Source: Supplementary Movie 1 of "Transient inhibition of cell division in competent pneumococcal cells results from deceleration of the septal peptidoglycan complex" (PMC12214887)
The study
The authors work with the bacterium Streptococcus pneumoniae, which can enter a short-lived state called competence, in which it takes up DNA and its division is delayed. Earlier work showed that ComM, a membrane protein made during competence and found at midcell, is needed for this delay. The authors use live fluorescence microscopy to ask how ComM acts at the division site.

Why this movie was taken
To view ComM across the whole division plane. A live cell of strain R4601, making ComM fused to the fluorescent protein mNeonGreen (shown in grey; bright signal reports ComM) from its native locus, was induced to become competent by adding the peptide CSP just before imaging. It stands upright in an agarose microhole at 37 °C, so the division plane lies parallel to the coverslip, and is imaged by HILO (inclined light sheet) microscopy. Single panel, one frame every 5 s, printed clock 0 to 240 s. Scale bar 1 µm.

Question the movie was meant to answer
How is ComM distributed in the division plane, and does that distribution change over time?

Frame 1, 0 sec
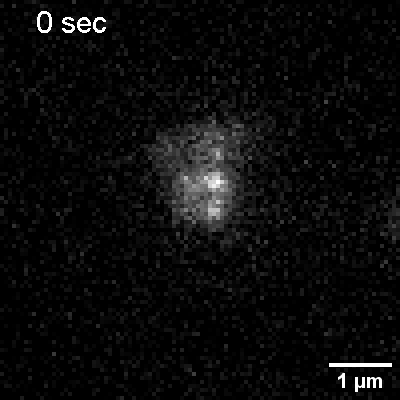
This is a single pneumococcus standing on end, so its division site is seen face-on. At midcell, FtsZ filaments beneath the membrane organise the division machinery, while membrane-bound synthases build the cross-wall and side wall from peptidoglycan. Added CSP is sensed by the receptor ComD, which activates the regulator ComE and switches on the early competence genes, comM among them. ComM is a membrane protein also known to protect competent cells from their own lytic enzyme, CbpD. Here it is followed as an mNeonGreen fusion, to ask whether it forms a continuous ring, fixed patches or moving clusters at the division site.

The cell has already made ComM, and the protein is unevenly spread. Two concentrated patches, about 0.5 µm apart, lie on one side of a dimmer zone roughly 1 µm across, about the width of a pneumococcal division site, and no complete, even ring is visible. The patches probably hold many ComM molecules each, perhaps gathered by division proteins or peptidoglycan intermediates. The weaker signal could be dispersed ComM or membrane outside the focal plane, and the fainter extension beyond this zone may be another part of a tilted cell or a neighbour. One frame cannot show whether the patches move.

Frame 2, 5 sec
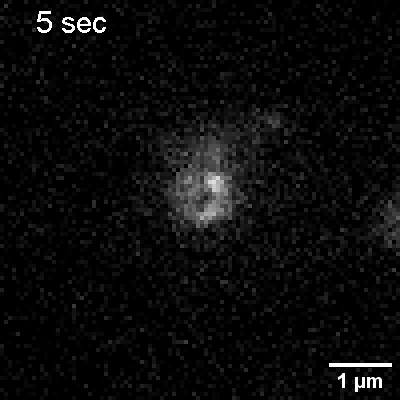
ComM now looks arranged around the rim of the division site: the signal surrounds a small darker centre in a ring about 1 µm across, far stronger on one side. This is what a membrane protein should show if the septum has not closed, though the cell may also simply have settled into a better plane of focus. The two patches noted earlier therefore probably sit on this rim.

The stronger patch has held its place for 5 s, whereas the other has spread into an arc and its brightest part lies roughly 0.1 µm further along the rim. A freely diffusing membrane protein could cross much of the ring in 5 s, so a lasting patch suggests that ComM is held there, probably by a partner or a structure. The arc could reflect directed movement, exchange of molecules or a slight tilt; one interval cannot separate these. A faint spot beyond the ring may belong to a neighbour.

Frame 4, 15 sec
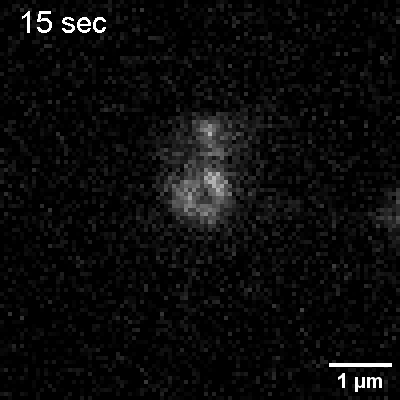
ComM is redistributing around the division site within seconds, with its patches changing on different schedules. The strongest patch persists on the same part of the rim, but by 15 s it is dimmer and drawn out along the ring. The opposite arc has shifted slightly and then faded, while the far side of the rim has gained signal, so ComM now outlines the darker centre more evenly. Bleaching could dim patches but not brighten the far side. ComM may be moving along the rim or leaving one holding site and collecting at another; with 5 s sampling, the patch's identity cannot be followed.

A second concentration has built up about 0.7 µm outside the ring, within the earlier faint extension. ComM is probably gathering there on membrane of the same tilted cell or an attached sister, though a focus change could contribute. The more distant faint spot has gone, so it was not a stable cluster in focus.

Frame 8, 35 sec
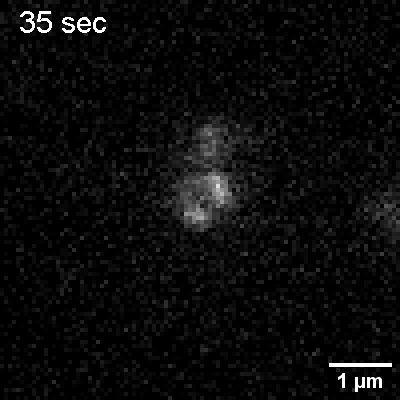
ComM keeps rearranging around a septum that stays open: its darker centre remains visible, and the ring neither closes nor evens out. The strongest patch dims by 20 s while the opposite arc brightens, then returns as a compact focus at 25 s. Over the next 10 s it draws out along the rim, its peak shifting about 0.15 µm, and by 35 s a second compact patch stands on the opposite side. Repeated gain at these places argues against bleaching alone, though small changes in tilt could exaggerate it.

The shift, roughly 15 nm/s, lies within the spread reported for the septal synthase PBP2x in pneumococcus (22 ± 13 nm/s) and is slower than most FtsZ treadmilling there (31 ± 9 nm/s) [PMC6386697]. ComM may therefore ride with a synthase or, less easily, with FtsZ. One short run cannot exclude ComM leaving one site and accumulating at the next.

The concentration outside the ring has spread and weakened, so the gathering suggested at 15 s was short-lived, or partly a matter of focus.

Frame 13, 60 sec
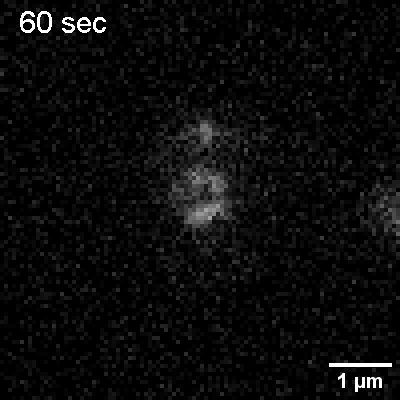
ComM shifts its balance between two sides of a septum that stays open, and its patches hold position more than they travel. The patch that drew out along the rim by 35 s is compact again at 40 s, then stays within about 0.1 µm as it dims by 50 s, briefly strengthens at 55 s and fades again. The opposite patch becomes the stronger one at 50 s. Between 55 and 60 s it lengthens into an arc of roughly 0.5 µm, reaching around the rim toward the fading patch.

The directed shift seen at 25–35 s therefore did not continue for that patch, which edges back slightly by 55 s. The new arc extends around the rim in the opposite sense to that shift. ComM probably exchanges between favoured sites on the rim, with short spells of movement or spreading along it. Slight tilt could still add to these swings.

The signal outside the ring persists and is a compact spot at 50 s, so the gathering there was not short-lived. It may be ComM at another site on this cell or an attached sister.

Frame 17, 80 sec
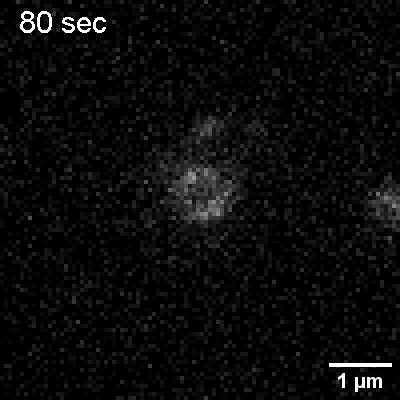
ComM loosens its strongest concentration and spreads more evenly around the septum, while the brightest part on one side moves onward along the rim. The long arc seen at 60 s gathers toward one end at 65 s, with a tail curving along the rim. By 70 s that end has dimmed sharply and the opposite side has gained signal, so ComM outlines a fuller ring, most even at 75 s. The original side is brightest again at 75 s, and at 80 s its peak sits about 0.2 µm along the rim, in the direction in which the tail pointed, with a small spot opposite.

Counted from 50 s, the bright part on this side has advanced nearly 0.3 µm in one sense, about 9 nm/s, first by stretching into an arc. ComM may be moving slowly along the rim, or leaving the trailing end while collecting at the leading one; the dimming at 70 s prevents one patch from being followed throughout. Bleaching or slight tilt may add to that dimming.

The ring keeps its width of about 1 µm, so the less distinct centre at 80 s is not evidence of closure. The signal outside it fades, then partly recovers.

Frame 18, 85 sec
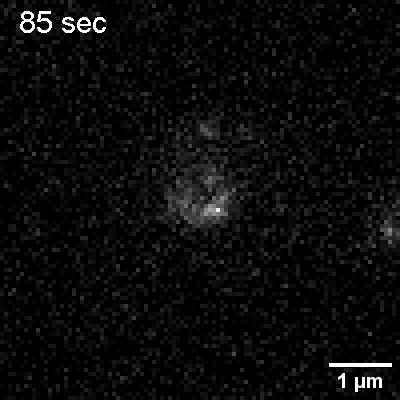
ComM gathers again into one dominant patch on the rim, reversing the more even spread of the previous 15 s. The patch that was broad at 80 s is tighter and brighter at 85 s, its peak within about 0.1 µm of where it was, and a short arm still follows the rim. Its brightest point is a single pixel and may be partly noise, but its surroundings brighten too, so bleaching cannot explain the gain.

The small spot opposite has gone. A weaker one appears about 0.3 µm away, slightly inside the ring's outline, but nothing shows that the first moved there. ComM probably left one short-lived site while more joined the dominant patch, either by binding a partner there or by drawing in along the arm. Holding still for 5 s does not separate an anchored patch from a slow one: the pace suggested at 80 s would carry it only about 0.05 µm.

The ring's outline shifts by roughly 0.1 µm while the signal outside it stays nearly in place, so slight tilt may exaggerate the contrast. The septum shows no sign of narrowing.

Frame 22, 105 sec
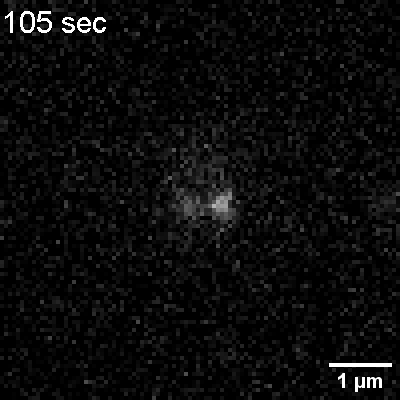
ComM's main patch creeps along the rim while weaker sites fill and empty within one or two frames. The main patch strengthens and becomes compact at 90 s, dims at 95 s as two other patches stand out around the darker centre, each about 0.5 µm from the next, and recovers at 100 s. By 105 s, one of these two remains opposite it.

The other patch at 95 s lies within about 0.1 µm of the weak spot seen at 85 s, after being absent at 90 s. Such return favours exchange at recurring sites, although brief focus changes could mimic it. The main patch advances about 0.14 µm in 20 s, near 7 nm/s, continuing in the same sense as the bright part of this side since 50 s. It stays compact at each intermediate position, so it is more likely moving slowly than hopping between two fixed sites. The patch opposite does not advance with it, so the upright cell is probably not simply turning.

At 90 s, faint signal links this zone to the spot described as outside, so both may belong to one tilted cell or a larger rim. That spot has faded by 105 s, possibly from defocus. The centre is now less clear, but this does not establish closure.

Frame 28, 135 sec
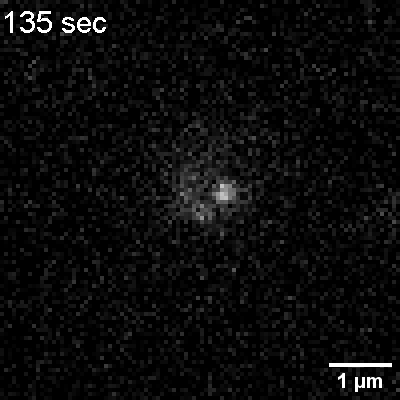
ComM now sits at three sites around an open septum, and the main patch finishes a slow run along the rim. It moves about 0.17 µm between 105 and 120 s, then stays almost still to 135 s. Since 50 s the bright part on this side has gone nearly a third of the way round, about 0.6 µm at 8 nm/s, as one compact patch from 85 s. Refilling of two fixed sites would have shown a jump, so directed movement is probable. It is slower than the averages reported in pneumococcus for PBP2x, 22 nm/s, and FtsZ, 31 nm/s [PMC6386697], so ComM may travel with a slower complex or pause between partners.

A second patch appears by 110 s about 0.5 µm from the main one, stays put until 115 s, then shifts about 0.2 µm by 125 s and weakens into an arc. The third patch creeps about 0.2 µm. All go the same way, which a slight turn of the cell could mimic, but the second and third still advance after the main one stops.

The main patch dims at 130 s, when ComM is most even, then re-forms in place by 135 s, suggesting exchange within it, or brief defocus. The darker centre is clear at 125–130 s, so the septum had not closed.

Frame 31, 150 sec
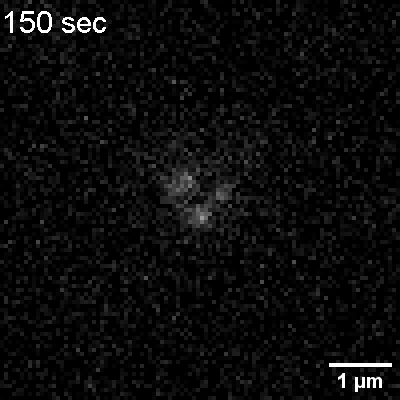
ComM shifts its weight among three sites on the rim while the sites themselves stay almost still. The main patch loses much of its brightness by 140 s as the patch opposite tightens. The remaining patch becomes the strongest at 145 s, when the opposite one nearly fades, only to return within about 0.1 µm of its old place by 150 s.

No patch moves more than about 0.1 µm. The main one has stood still since 120 s, when its former 8 nm/s would have carried it another 0.2 µm, so its run has ended or paused. Molecules are probably leaving and rebinding at sites that last for tens of seconds, perhaps paused division complexes. Bleaching cannot explain the gains, although a slight rocking of the cell could exaggerate the alternation.

A fainter bridge of ComM along the rim joins two patches at 145–150 s, possibly molecules passing between them. The centre is still dark at 150 s, so the septum remains open; the signal outside it is now only diffuse.

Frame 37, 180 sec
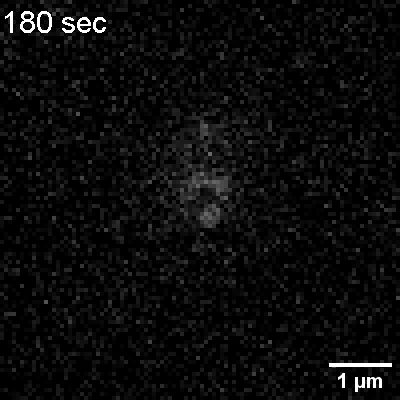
ComM clears from one part of the rim and spreads along another, while the strongest patch from 150 s swings to and fro instead of staying anchored. It shifts about 0.15 µm one way by 165 s, then some 0.25 µm back past its starting place by 180 s, dimming at 170 s on the way. One patch may be reversing, or ComM may be redistributing along a short stretch of rim.

The neighbouring broad patch loosens by 155 s and briefly regathers at 160 s. By 170 s its signal forms an arc about 0.3 µm further along the rim. The third patch, still since 120 s, shifts 0.15–0.2 µm toward this arc between 165 and 170 s, and the two are nearly continuous by 180 s. These opposite shifts could be sliding or exchange, but simple turning of the cell would move everything one way.

ComM also re-forms a compact spot about 1 µm from the ring's centre at 160–165 s, brightest while the ring dims; it soon weakens but remains at 180 s. That opposite change suggests rocking or defocus contributes to the shifts too.

Patches on facing sides remain about 0.6 µm apart around a dark centre, so no constriction is evident; the earlier 1 µm width probably included blur.

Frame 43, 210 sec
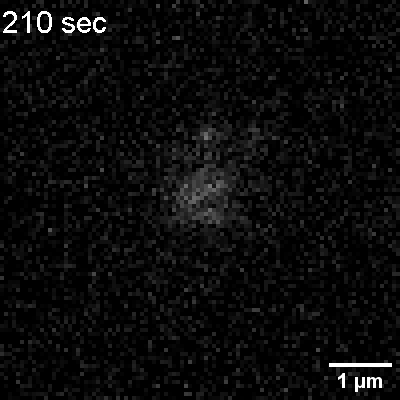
ComM empties the site it has occupied since 150 s, gathers on the facing side of the septum, then disperses with a weak return to the old place. The patch there is still strong at 185 s, fades at 190–195 s and is no longer distinct by 200 s. Meanwhile one end of the facing arc gathers into a focus, strongest at 200 s, that shifts only about 0.1 µm from 190 to 205 s. No patch is seen travelling between the two sites, so unbinding and rebinding is more likely than sliding. Bleaching cannot explain the gain, though tilt could contribute.

By 210 s this focus has dissolved into broader signal, while a weak concentration reappears within about 0.1 µm of where the lost patch stood at 185 s. The place may outlast its occupants, but that patch had been swinging along the rim, so so close a return could also be chance. Diffuse signal now crosses the centre, but the outline has not narrowed, so defocus is likelier than closure. The spot about 1 µm away persists, probably on another part of this cell or an attached sister.

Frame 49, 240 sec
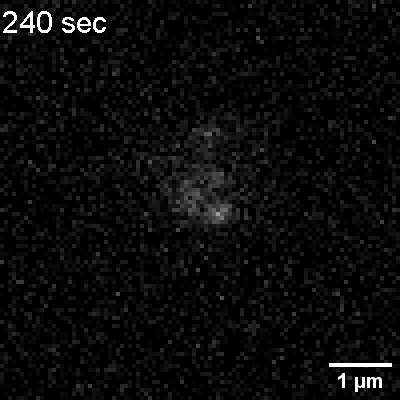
ComM gathers from the diffuse spread at 210 s into patches again, then passes its strongest concentration between sites about 0.5 µm apart. It forms a band along one side of the rim at 215–220 s, and by 225 s only one end stands out, as a compact focus. At 230 s three patches surround a darker centre, so the filled centre at 210 s was not closure. The focus then fades while a neighbouring patch, lost at 220 s, returns within about 0.1 µm of its earlier place and is strongest at 240 s. No patch crosses the gap, so unbinding and rebinding fits this exchange better than sliding, although tilt could exaggerate the swings.

Over four minutes, ComM forms a patchy, changing ring rather than an even one. Its clearest directed movement was the slow run at 50–120 s, about 8 nm/s over nearly a third of the rim; it was not sustained into full circling. Partners in the division machinery probably hold ComM briefly and sometimes carry it, letting it act around the whole septum. The ring shows no clear narrowing, but pneumococcal division takes roughly half an hour, so this movie cannot by itself show the delay.

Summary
CSP, sensed by the ComD–ComE system, makes pneumococcus competent and switches on comM. Its membrane protein goes to the division site, where FtsZ and peptidoglycan synthases build the cross-wall and where earlier work says ComM delays division. In this cell ComM was already present at 0 s, in two patches on one side of the site. By 5–35 s it outlined a darker centre, as expected of a membrane protein around an open septum, with patches on opposite sides at 35 s. From 50 to 120 s the bright part on one side crept nearly a third of the way round the rim, about 0.6 µm at 8 nm/s, as one compact, dominant patch from 85 s; it then stopped. Three patches stood around the rim at 150 s, one of them swung to and fro until 185 s and was gone by 200 s, and a neighbouring site was strongest at 240 s. Other patches faded and reappeared nearby. ComM is therefore probably held briefly by partners, exchanged among them and at times carried along the rim. Overall dimming is probably mostly bleaching. No clear narrowing was seen, but four minutes is short for a division lasting about half an hour.

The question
Largely answered for this cell. ComM is unevenly distributed: it forms one to three patches, joined by weaker signal, around an often darker centre, best seen at 35, 130, 150 and 230 s. The distribution clearly changes within 5–10 s, as 0, 35, 85, 150 and 240 s show together. Gains at some places while others dim cannot come from bleaching, although rocking or defocus may exaggerate them. One patch probably moved along the rim at 50–120 s: it passed through the places in between, and the other patches did not keep time with it, so simple turning of the cell is unlikely. Elsewhere, 5 s sampling of a dim ring cannot separate sliding from unbinding and rebinding, and no patch circled the whole ring. It is one cell without a division marker or a fixed-cell control, and it does not show what moves ComM or how ComM delays division.

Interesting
The slow run at about 8 nm/s is slower than the averages reported in pneumococcus for PBP2x (22 nm/s) and FtsZ (31 nm/s) [PMC6386697], while a brief shift in the opposite sense at 25–35 s, about 15 nm/s, is nearer PBP2x. ComM may travel with a peptidoglycan-synthesising complex rather than ride directly on FtsZ. In the same study's movie of horizontal cells, ComM patches also appear to slide across the septum, at roughly 5–15 nm/s. Confidence is moderate that the run is real and low on its carrier. Faster imaging with PBP2x or the elongation synthase PBP2b in a second channel, in FtsZ GTPase mutants and with synthesis inhibited, would test this.

ComM patches reappear within about 0.1 µm of earlier places (145–150, 210 and 240 s), which could mark docking sites such as paused division complexes. Confidence is low: on so small a ring, some returns would occur by chance. Single-molecule tracking would test this.

ComM also gathers about 1 µm from the ring's centre (35, 85 and 240 s). This may be a daughter's future division site, an attached sister or a tilted part of this cell. ComM there is likely, its identity uncertain; a membrane dye, MapZ or FtsZ marker and z-stacks would distinguish these.

